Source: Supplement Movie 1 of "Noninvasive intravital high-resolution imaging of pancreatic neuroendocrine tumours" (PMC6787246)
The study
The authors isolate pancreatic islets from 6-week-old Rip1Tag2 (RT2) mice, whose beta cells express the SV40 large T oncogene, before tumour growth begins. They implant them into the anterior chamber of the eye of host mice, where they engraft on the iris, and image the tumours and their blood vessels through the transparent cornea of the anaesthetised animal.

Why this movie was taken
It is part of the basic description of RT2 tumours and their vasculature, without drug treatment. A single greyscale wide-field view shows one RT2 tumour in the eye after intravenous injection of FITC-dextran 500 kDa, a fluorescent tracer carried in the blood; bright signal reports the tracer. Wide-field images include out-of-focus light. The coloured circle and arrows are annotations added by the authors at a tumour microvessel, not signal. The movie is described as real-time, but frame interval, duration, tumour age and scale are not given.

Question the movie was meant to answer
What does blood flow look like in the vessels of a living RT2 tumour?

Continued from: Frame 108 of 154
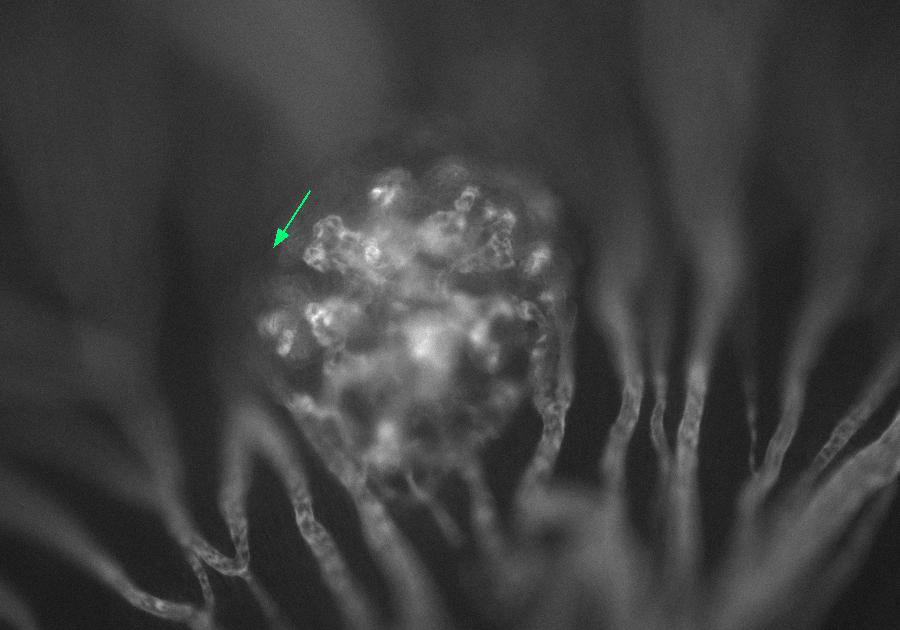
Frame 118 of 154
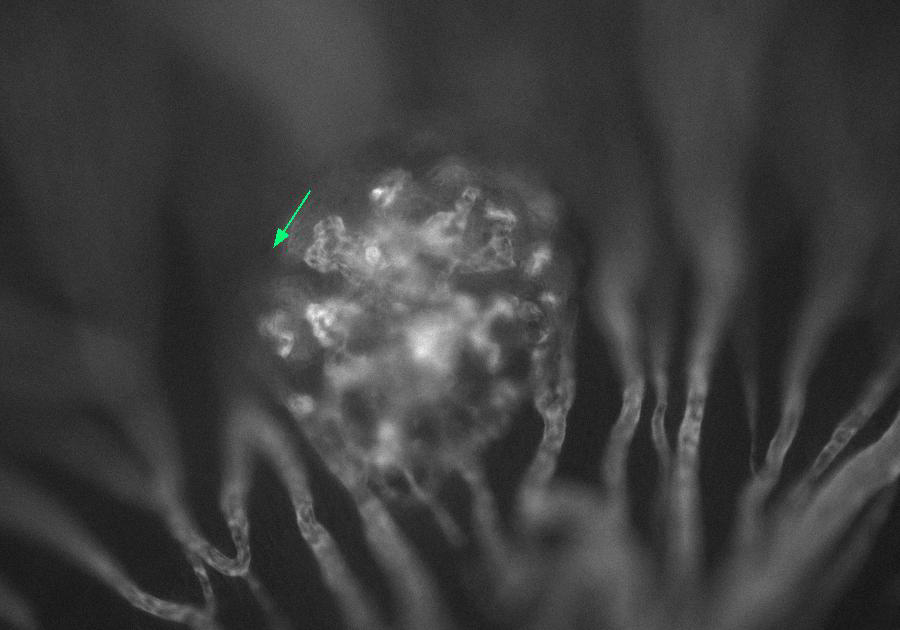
Blood in the marked microvessel keeps running back toward the tumour's base. Dark-centred red cells outlined by plasma move down the rim cluster's outer arm, at less than half the speed they had before the reversal, so the cluster now looks like a finer mesh of rings. Slower flow blurs the cells less and makes them easier to see. Beside it, the small inner loop's tracer ring stays in place with little change. Such persistence rules out a freely passing red cell and leaves a vessel seen end-on or nearly still plasma around a lodged cell; the partly filled centre by the end could reflect plasma entry or focus.

In the forked vessel, the trunk's speckle gives way to lengthwise bright streaks just below the junction. Because blood there runs from the iris into the two limbs, the streaks are not merging streams; plasma gathering along the midline ahead of the split, or blur from fast flow, is likelier.

The tuft at the tumour's base stays dim, with only a slight recovery, so its plasma-rich filling has not returned. The core patch remains bright without readable flow.

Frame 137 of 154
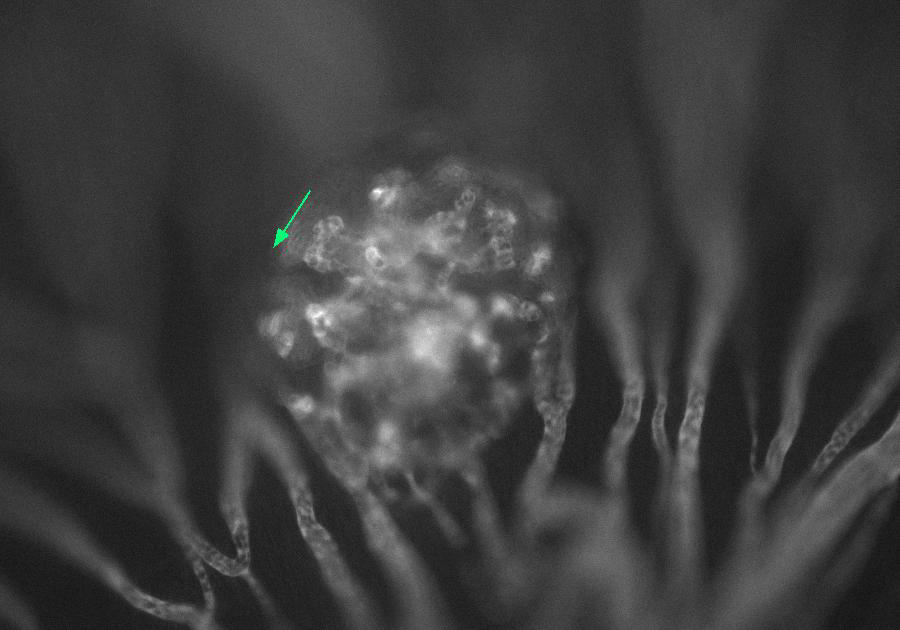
Blood in the marked microvessel continues toward the tumour's base, at a slow, steady pace down the rim cluster's outer arm, as the authors' arrow holds. The streaked band beside the arrow becomes visible again, although its motion remains unreadable.

The cluster's form changes more than its flow. The central hollow, so far a constant dark area inside the vessel loop, gradually loses contrast and becomes a mottled grey area, while the inner arm of the loop fades and the outer arm stays clear. Blood may now be spread over or around the enclosed tissue, or the loop may have tilted or changed in filling. Vessels elsewhere stay sharp, so a general loss of focus is unlikely, but a small local shift in depth cannot be excluded.

In the upper mesh, small dark-centred rings come and go, as outlined red cells would. They travel at about the same speed as before, so the mesh has not slowed.

The small inner loop's ring persists, then ends with a brighter cap and shifted dark centre, which favours slowly changing contents over a permanently lodged cell. In the fork's trunk, lengthwise streaks give way to discrete bright patches and then finer speckle, so cell packing varies on this feeding route.

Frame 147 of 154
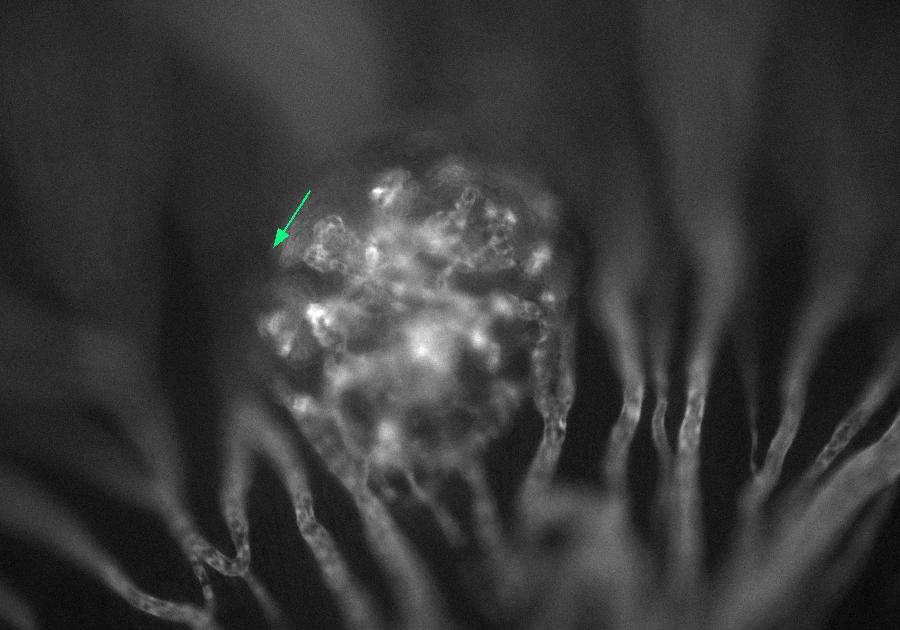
Blood in the marked microvessel still runs toward the tumour's base: the rim cluster's contents keep moving down its outer arm, and the authors' arrow holds. Dark-centred rings in the rim cluster and upper mesh keep redrawing into other irregular networks, as expected of red cells moving in labelled plasma. In the upper mesh they advance at their usual pace.

In the rim cluster, a thin tracer outline encloses a broad, mottled area where the dark hollow used to be. It is either tissue ringed by a vessel and overlaid by blurred plasma, or a wide lumen packed with cells.

The small inner loop's dark centre fills in and it ends as a compact bright patch, further weakening the idea of a permanently lodged cell. The patch changes little from frame to frame, so exchange there remains slow.

In the fork's trunk, lengthwise streaks return briefly, then give way to discrete dark cells among bright plasma, so the inflow varies in cell packing. The core looks brighter at the end, but contrast rises across the whole view in that last frame, so this says nothing about flow there.

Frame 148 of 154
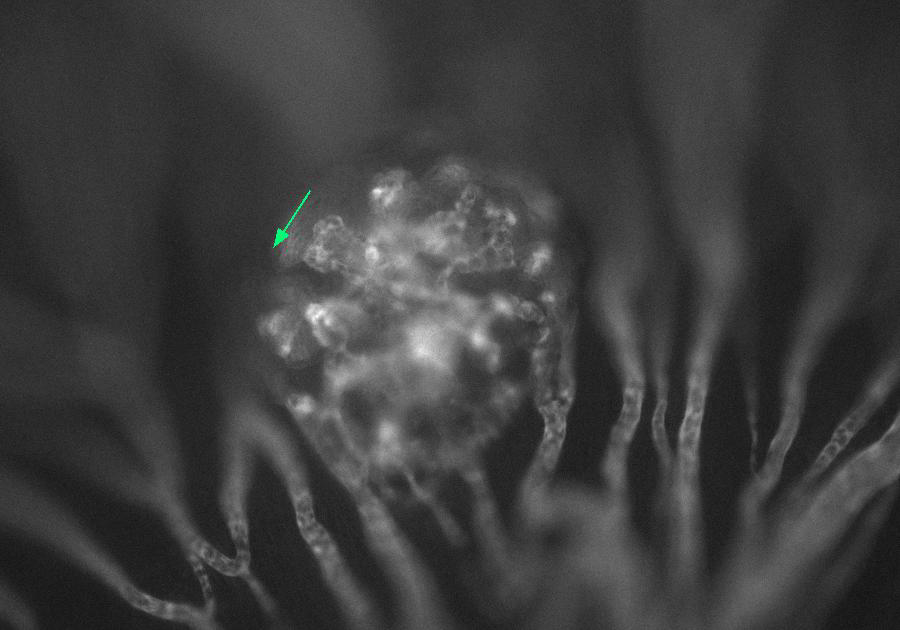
Blood moves at different rates in different parts of this vascular bed, as this single-frame step shows. In the forked vessel's trunk, the red cells and plasma are rearranged completely: the bright plasma spot at the junction is gone, and several separate dark cells now sit in labelled plasma below it. Fresh blood from the iris has replaced the column within one frame, as expected on a fast feeding route.

The rim cluster and the small inner loop, by contrast, keep most of their outline and brightness. In the cluster the fine detail shifts slightly down the outer arm, toward the tumour's base, so its blood moves more slowly and no new reversal occurs. High resistance in narrow, tortuous tumour vessels would produce this, although fixed walls or enclosed tissue also account for part of the stable pattern. In the upper mesh, the tracer outlines redraw into small dark-centred cells while the outer ring softens, consistent with continued red-cell passage at an intermediate rate.

The core dims only because the whole view returns to its usual contrast, which says nothing about its perfusion.

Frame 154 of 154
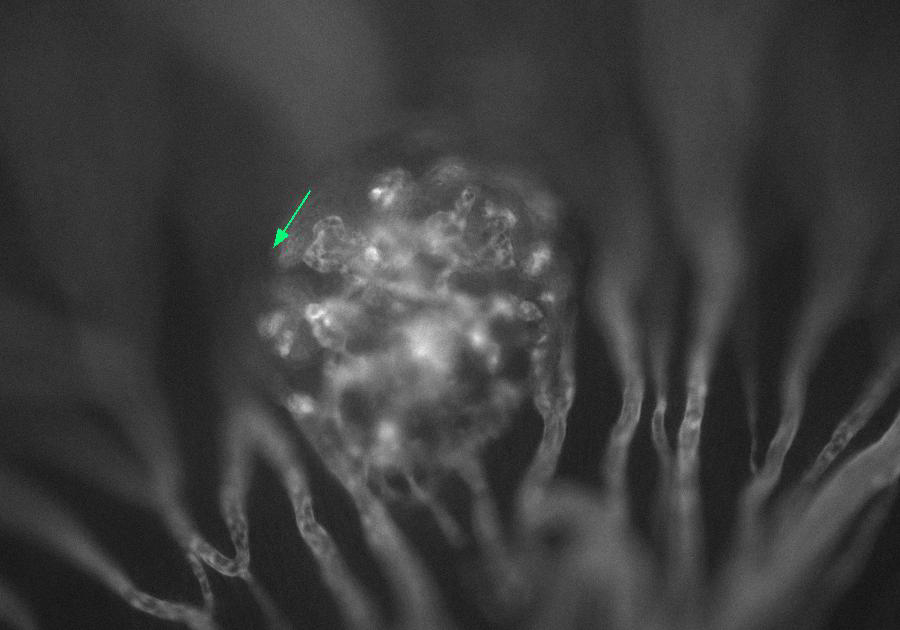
Blood continues through the tumour to the movie's end, with local cell content still varying. In the marked microvessel, the rim cluster's contents still move toward the tumour's base, as the authors' arrow shows, so this reversed phase has already lasted about twice as long as the first one.

In the forked vessel's trunk, separate dark red cells give way within a few frames to a smoother column with lengthwise plasma streaks below the junction. As blood here divides into two limbs, plasma drawn out ahead of the split, or blurring by faster flow, is the likely cause.

In the rim cluster, the small dark-centred cells merge into a mottled area bounded by a thin tracer outline, and the central hollow only partly regains its contrast. A fixed vessel edge with changing contents fits best. The small inner loop stays a compact, nearly unchanging bright spot, and the cluster below it splits into separate bright patches, probably as red cells displace plasma.

Three reversals have thus occurred in one looped microvessel at irregular intervals, while the other readable tumour vessels kept their direction. No vessel visibly remodels, and core flow remains unproven.

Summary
The tumour grows on the iris and is supplied through a bed of looped, irregular microvessels joined to longer, more even iris vessels. FITC-dextran labels the plasma, so red cells appear as dark gaps that reveal movement. Speckle renews in the wider iris vessels and in the forked vessel at the tumour's margin throughout, and blood there runs from the iris into the two limbs, so the fork probably feeds the tumour. In the looped microvessel at the rim, next to the authors' arrow, patches of red cells and plasma move toward the tumour's far tip until frame 23, toward the base from 24 to 48, toward the tip from 49 to 105, and toward the base from 106 to the end. The arrow flips at the same frames. A small inner loop joined to it changes restlessly while blood runs toward the tip and becomes nearly still while it runs toward the base. Other readable tumour vessels keep one direction. One very thin iris vessel stalls from about frame 36 to 52, then flows again. Vessel layout is stable apart from the rim loop's central hollow, which fades after about frame 110. Real times and speeds cannot be given because frame interval and scale are unknown.

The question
Yes, for the surface vessels. Blood flow in this RT2 tumour is continuous overall but very uneven, and in one microvessel it alternates in direction. The movement of the vessel's contents confirms this independently of the authors' arrow. The fork's trunk carries blood more than ten times as far per frame as the rim loop, and the upper mesh is intermediate and steady. Alternating flow through one vessel is known from other tumours [PMC2661770]. Out-of-focus light leaves flow in the core unresolved, and the faint streaked band beside the arrow cannot be followed on its own.

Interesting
First, the reversals are local and irregular. The phases last at least 23, then 25, 57 and at least 49 frames, and each turn takes only a frame or two, while the upper mesh and the cluster below keep their direction. A segment with nearly equal pressures at its ends, tipped by red cells plugging and clearing a neighbouring branch, could cause this better than a regular pulse. My confidence that the reversals are real is high, and in the cause low; labelled red cells with heartbeat and breathing recorded would test it.

Second, the reversals change a wider route. While the rim loop runs toward the base, it moves more slowly, the vessel crossing the tumour toward its base slows to about half or less, and the small inner loop is almost still. One supply route may thus switch between fast and slow states, with uneven oxygen delivery as a possible result. My confidence in the coupling is moderate; an oxygen probe, or briefly blocking one branch, would test it.

Third, red cells stall in a thin iris vessel while its neighbours flow. This shows that intermittent flow is not confined to the tumour's own vessels here. Its timing overlaps the first reversal but starts and ends later, so a link is unlikely. My confidence in the stall is high; a longer recording would show how often it happens.

